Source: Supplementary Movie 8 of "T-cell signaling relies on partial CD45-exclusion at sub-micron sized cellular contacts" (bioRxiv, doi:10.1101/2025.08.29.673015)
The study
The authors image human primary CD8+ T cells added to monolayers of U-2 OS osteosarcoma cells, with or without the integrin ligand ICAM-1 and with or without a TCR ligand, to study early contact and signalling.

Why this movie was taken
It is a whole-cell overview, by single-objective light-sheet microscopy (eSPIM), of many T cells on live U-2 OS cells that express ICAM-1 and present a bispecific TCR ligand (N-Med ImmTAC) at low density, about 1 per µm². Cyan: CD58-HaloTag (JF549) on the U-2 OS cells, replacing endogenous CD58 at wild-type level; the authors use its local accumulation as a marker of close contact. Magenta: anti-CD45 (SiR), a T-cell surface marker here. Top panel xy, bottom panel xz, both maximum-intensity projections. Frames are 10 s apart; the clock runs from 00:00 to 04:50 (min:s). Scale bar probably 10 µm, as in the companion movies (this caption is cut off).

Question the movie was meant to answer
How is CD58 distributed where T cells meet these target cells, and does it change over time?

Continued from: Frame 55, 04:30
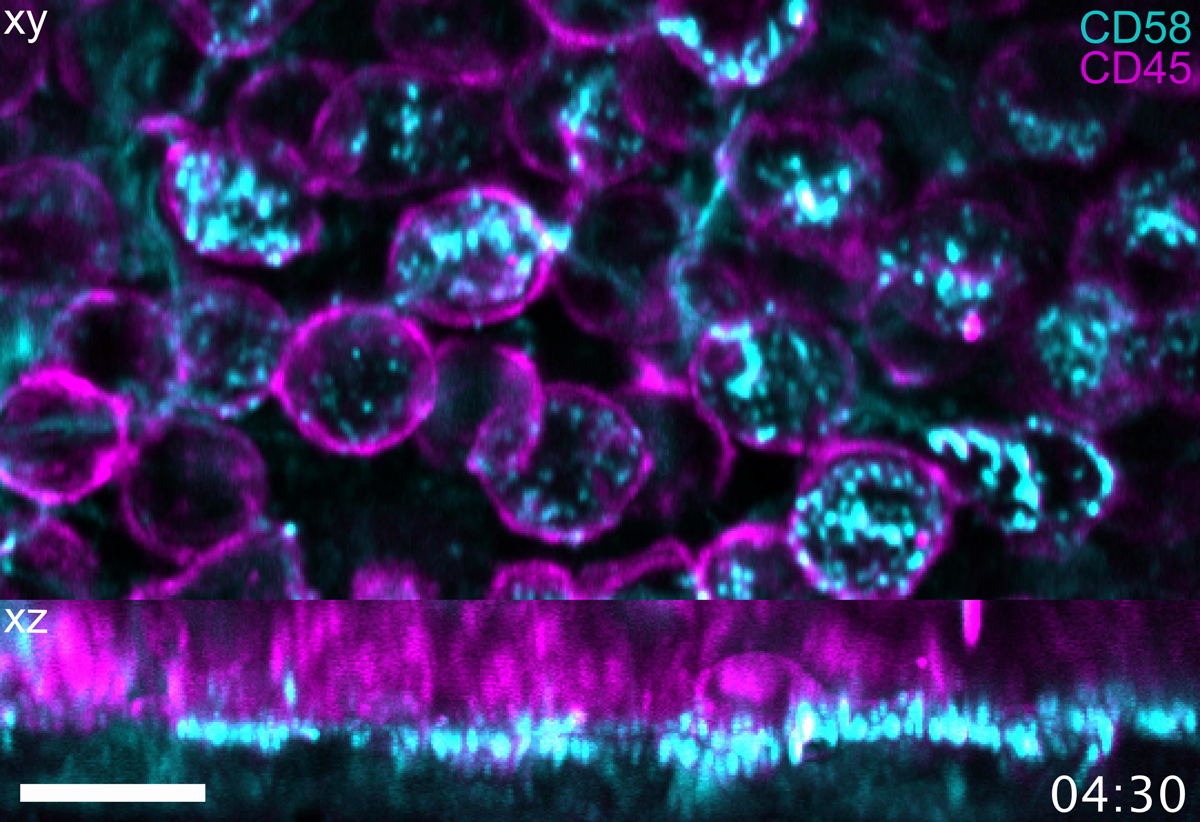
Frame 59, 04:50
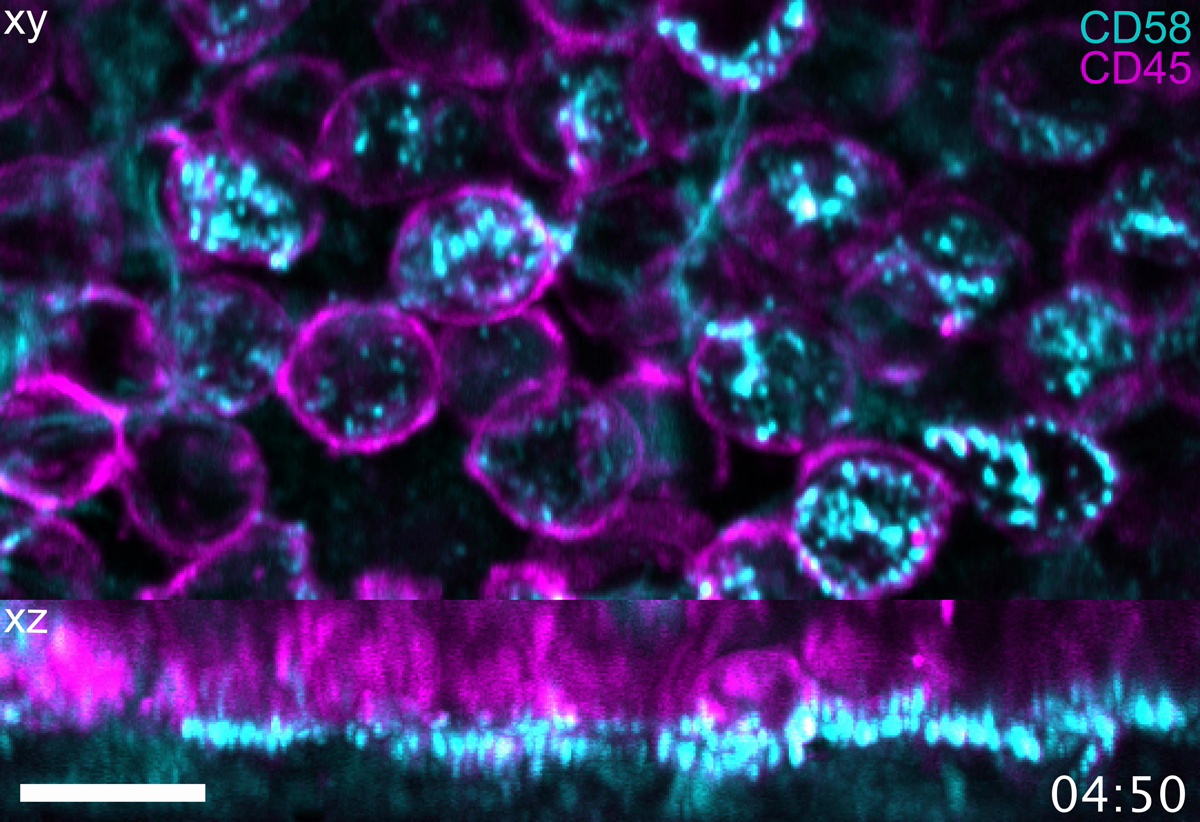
The mobile T cells keep jostling engaged neighbours while CD58 contacts are remade or weakened. The newcomer overlapping the shape-changing cell draws back into a rounder outline by 04:50, while the newcomer on its other side still overlaps it. The shape-changing cell stays put, but its fine CD58 spots dim and blur, mostly after 04:40, without vanishing. Probably parts of its membrane are lifting off the tumour cell and CD2-CD58 bonds are releasing, perhaps as neighbours push it. A third, nearly bare CD45 outline also advances toward its free side.

Long-engaged cells hold on but rearrange: the central streak in one links into branches by 04:40, then splits into spots around a denser cluster, with more along its rim. In another, a CD58 hook persists beside a CD45-rich, CD58-poor area, which hints at segregation but cannot establish it in projection.

Over these five minutes, CD58 stays concentrated at the interface in many small, changing contacts, with no common progression to one central patch.

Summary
Human CD8+ T cells build close contacts with U-2 OS cells from many small sites, where CD2 probably traps CD58 diffusing in the tumour membrane. At 00:00 a few T cells overlie scattered CD58 spots. By 00:40-01:10 many have several to about twenty, aligned along the T cell-tumour boundary in side view. Across the field, detected spots roughly double by 02:00 and then level off. From 01:10 to 02:30, early-engaged cells brighten their contacts and join some into patches and branches, while one T cell spreads into an angular shape and a tumour-membrane sheet stands up to about 5 µm above the contact plane. Nearly bare T cells keep arriving or moving.

From 03:10 contacts are remodelled in different directions: one cell compacts its CD58, above which a column stands about 1.5 µm high from 03:20 to 04:00 before shortening; another ends at 04:50 with a central cluster and a rim of spots. A stationary round cell's spots fade after 03:50, and the shape-changing cell rounds up with dimmer spots as others crowd it. Actin forces, LFA-1 adhesion and bond turnover probably drive this, but were not labelled, and TCR signalling was not measured.

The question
CD58 gathers at the T cell-tumour interface in many discrete spots, and this distribution changes over time. The spots multiply until about 02:00, many brighten or merge into patches by 02:30, then they rearrange through 04:50 as central clusters, branches, rims or scattered spots. Some contacts weaken, and a few T cells stay nearly bare, so there is no single sequence or final pattern. In the single companion overviews, T cells also form many spots with ICAM-1 but no ImmTAC, and only few with ImmTAC but no ICAM-1, so ICAM-1 may matter more than the TCR ligand for this pattern.

The movie answers the question clearly for location and change across the population, best shown at 00:00, 01:10, 02:30 and 04:50. It answers only partly for how individual contacts grow or fuse, and whether they exclude CD45, because of projection and 10 s sampling.

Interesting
First, the tumour layer's diffuse CD58 dims while contacts brighten, but draining by T cells is probably not the main cause. CD45-poor tumour areas lose about 30% by 04:30, and about 35% over 5 min in the companion movies, including one where contact area does not grow. Bleaching may suffice. Moderate confidence, since these are display intensities; FRAP, raw intensities and CD2-blocked T cells would test it.

Second, a rounded body above the interface is CD45-rich at 00:00, fills with diffuse CD58 signal by 01:10, loses about half by 02:30 and nearly all by 03:30, faster than the tumour layer dims. Other T-cell bodies show a similar haze, one at 00:00-00:20 and a newcomer from 04:10. It could be a T cell overlying a tumour bleb, transferred membrane, dye uptake or scattered light. Low confidence; use single z-slices, a second tumour-membrane marker and a viability dye.

Third, some T cells stay nearly bare beside heavily engaged ones throughout. The difference is clear, its cause is not: T-cell state, local tumour glycocalyx or chance ligand encounter are possible. Track cells with calcium, CD2 and LFA-1 reporters, remove glycocalyx, and vary ImmTAC and ICAM-1.

